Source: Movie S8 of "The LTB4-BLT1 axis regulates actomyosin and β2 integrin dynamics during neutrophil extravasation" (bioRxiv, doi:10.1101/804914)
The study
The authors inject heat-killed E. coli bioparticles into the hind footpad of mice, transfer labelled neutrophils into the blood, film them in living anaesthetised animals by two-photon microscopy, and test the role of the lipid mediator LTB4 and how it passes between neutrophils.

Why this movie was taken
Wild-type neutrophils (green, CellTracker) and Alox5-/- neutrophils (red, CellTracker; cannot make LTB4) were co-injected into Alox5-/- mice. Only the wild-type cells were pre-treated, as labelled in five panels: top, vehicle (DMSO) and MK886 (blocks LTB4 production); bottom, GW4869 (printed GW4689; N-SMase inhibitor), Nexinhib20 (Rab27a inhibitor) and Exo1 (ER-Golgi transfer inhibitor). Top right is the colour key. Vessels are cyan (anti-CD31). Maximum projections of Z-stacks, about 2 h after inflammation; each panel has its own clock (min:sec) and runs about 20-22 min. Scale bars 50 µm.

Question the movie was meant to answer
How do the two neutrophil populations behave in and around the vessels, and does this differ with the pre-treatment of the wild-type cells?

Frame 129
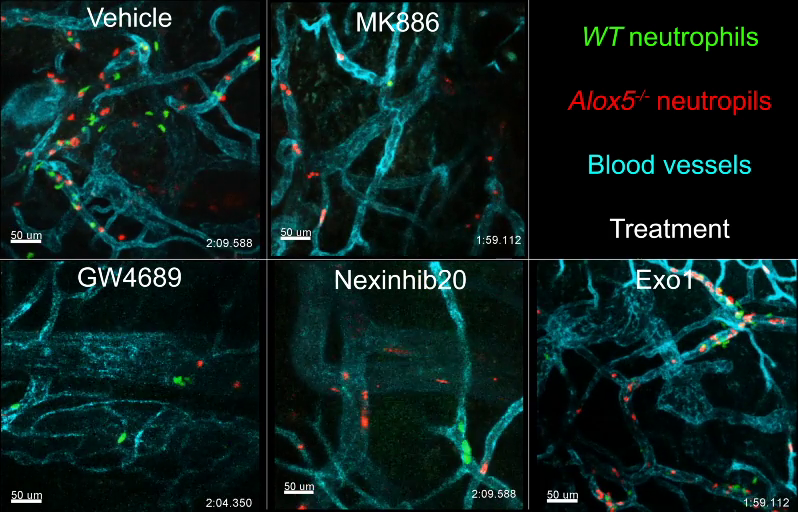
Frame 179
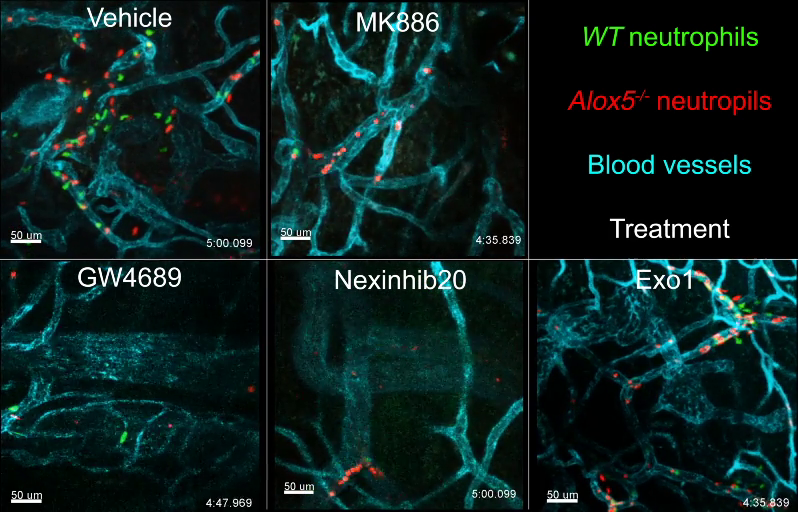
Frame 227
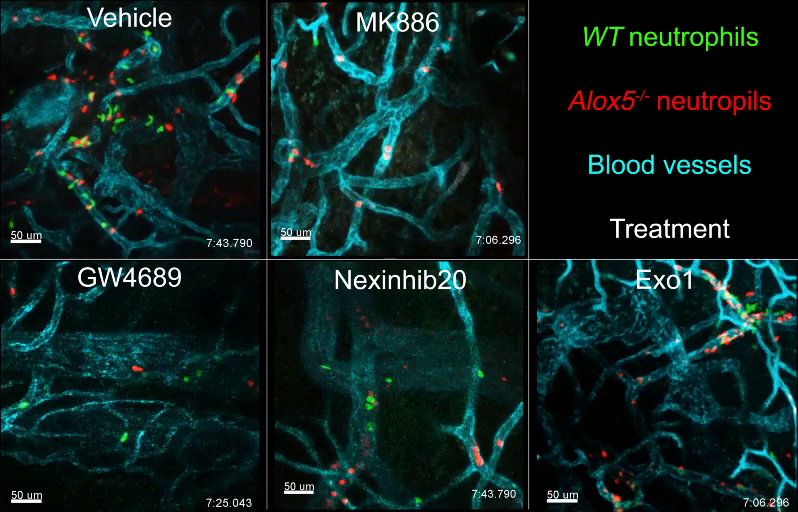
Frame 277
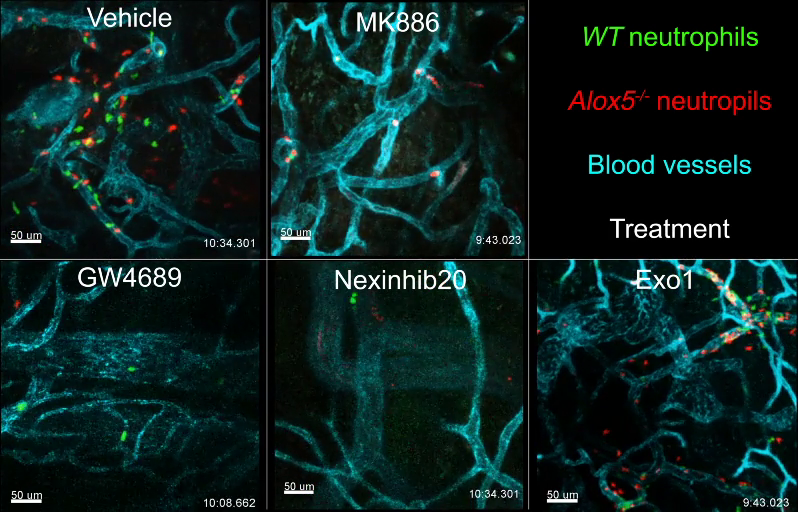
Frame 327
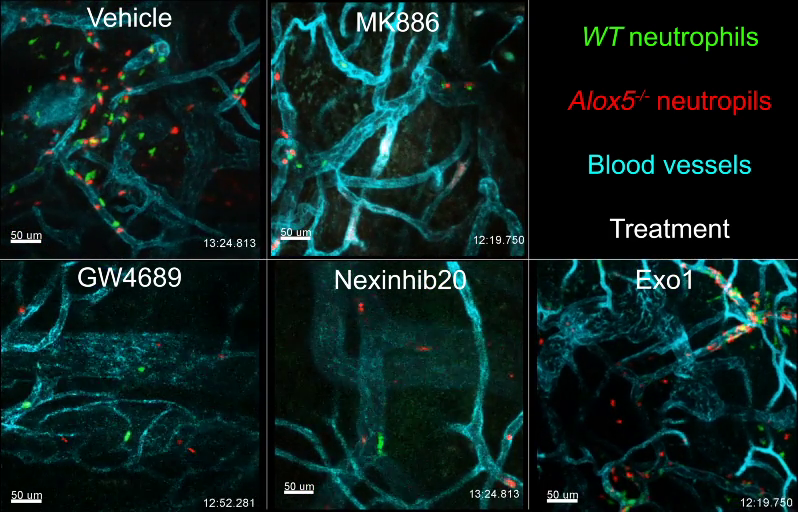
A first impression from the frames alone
Nexinhib20 reverses the genotype order of retention: the treated wild-type cells hold least. Seen: wild-type cells in the Nexinhib20 field are almost always gone by the next stack, while a few untreated Alox5-/- cells hold for minutes, such as the one at the branch early on. The stack-to-stack figures in the summary were 2% (wild-type) against 16% (Alox5-/-). With MK886 and GW4869 the order was opposite (59% against 46%, 86% against 61%). Inference: losing a shared LTB4 signal should affect both genotypes similarly, so the extra wild-type deficit hints at a second effect inside the treated cell. Established knowledge: Rab27a drives neutrophil granule release, and later work reports that Nexinhib20 reduces neutrophil adhesion and beta2-integrin activation through Rac1. Part of the poor recruitment may therefore be direct. That would not explain why untreated Alox5-/- cells also hold poorly, unless vessel flow or drug carry-over contributes.

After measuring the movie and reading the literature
Apparent Nexinhib20 genotype reversal rests on five cells
In one filmed field treated wild-type neutrophils almost never stay put while five untreated LTB4-deficient cells do (0 of about 290 passages against 5 of about 670), a gap too small and too tied to vessel site to show a reversal, and the paper's three-mouse graph shows both types arresting equally rarely.

The proposal is that Nexinhib20 reverses the usual order, so that treated wild-type (WT) neutrophils hold less than untreated Alox5-/- cells, hinting at a direct action of the drug. Deciding cause would need a second field, matched venules, LTB4 rescue or Rab27a-knockout donors. None is available here.

The raw contrast is present. Three per cent of WT and 15-16% of Alox5-/- spots recur in the next stack, and the intervals do not overlap. The same code links 91-98% of both colours in vehicle and Exo1, so held cells are detectable.

Spots are not cells, however. Evenly spaced strings of dots are, I infer, rolling cells caught in successive optical slices. At the paper's 30-second duration, 0 of about 290 WT passages and 6 of about 670 Alox5-/- passages were held (Fisher p about 0.19). One of the six is different cells passing the same place, leaving five. Four stood in small left branches that received 13 WT passages in the whole film. Stratified by vessel, the six-hold contrast gives one-sided p 0.21. In the wide vessels, once holds are set aside, recurrence equals chance for both types: 0.9% against 1.0% for WT and 3.7% against 3.6% for Alox5-/-. The remaining gap there reflects red-cell density. Zero WT holds where two or three are expected does not prove equality either.

The comparison panels give partial support. With MK886 the order depends on threshold. With GW4869, WT persistence really is higher, but two standing sites supply most WT spots. In Movie S3, undrugged Alox5-/- cells alone reach 82-84%, dominated by three standing cells, where the paper reports about 5% arrest. The spot statistic therefore says little about the fraction of cells arresting. It also shows that fields differ widely for reasons I cannot identify.

The source paper plots the relevant comparison. In Fig. 5B, over three mice, both types arrest at about 1-2% and roll at about 95% with Nexinhib20. This nearly meets the first reader's own refutation criterion, although venules were not matched.

Treated cells are impaired: Itgb2 redistribution falls in vivo (Fig. 5G) and adhesion falls in vitro (Fig. S3G). GW4869 has similar in-vitro effects, and loss of autocrine LTB4 would suffice. Rab27-knockout neutrophils migrate poorly towards LTB4, so a cell-intrinsic contribution is plausible but untested.

Conclusion, limited to this field: both populations hold poorly, as published. The reversal rests on five Alox5-/- cells and is not established.

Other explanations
(1) Direct LTB4-independent effect of Nexinhib20 in treated WT cells as the cause of this gap: about 12%. For: direction; Fig. 5G (less Itgb2 redistribution in vivo) and S3D-G (less adhesion, cortical NMIIA and F-actin polarity, more internalised ITGB2). Against: GW4869 gives similar S3D-G changes, lost autocrine LTB4 suffices, and Fig. 5B arrest is equal. (2) Missed WT holds through tight linking or colour detection: about 5%. Looser linking (8-12 px, gap 2) yields 1-3 WT 'holds', but each has only 3-4 detections and red then gives 23-45, so this is mostly re-occupation. (3) Drug carry-over or fast flow in the field: untested; could explain why both hold poorly, not a genotype gap. (4) Authors' reading, shared loss of EV-carried LTB4: explains poor holding of both and predicts no reversal; it is compatible with but not proved by this movie. The remaining 3% is for unlisted causes.

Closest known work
Nearest: source preprint 10.1101/804914 (opened): same experiment scored per cell over mice; shared arrest failure, no visible genotype gap. Next: PMC4221698 (opened, passages): Rab27b and Rab27a/b knockout neutrophils migrate poorly to MIP-2 and LTB4, and double-knockout mice recruit poorly to lung after MIP-2 but not LPS. Same: a cell-intrinsic Rab27 role in neutrophil recruitment; differs: knockout, transwell and lung, and a proposed uropod-release defect rather than weak arrest. PMC10865916 and PMC6321979 (abstract openings only): Nexinhib20/GW4869 in lung cancer; Rac in neutrophil adhesion. The Nexinhib20-Rac1-beta2 integrin report named by the first reader was not found in five searches and remains an untested lead. Left as new: nothing shown; only the unproved possibility of an added direct effect in vivo.

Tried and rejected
Raw spot persistence (lettering and a tissue speck counted). Thresholds 40-90 with bootstrap over tracks. Looser linking to rescue WT holds. Vessel stratification and chance-re-occupation test with time-block bootstrap. My first reading that wide vessels kept a small real gap (2.7 vs 6.7%) was dropped after the chance test. My count of six holds became five on viewing. Limits: one field, one animal presumably; passages are per stack, so slow cells can count more than once and p values are approximate; vessel regions were drawn after seeing the holds; red cells outnumber green.

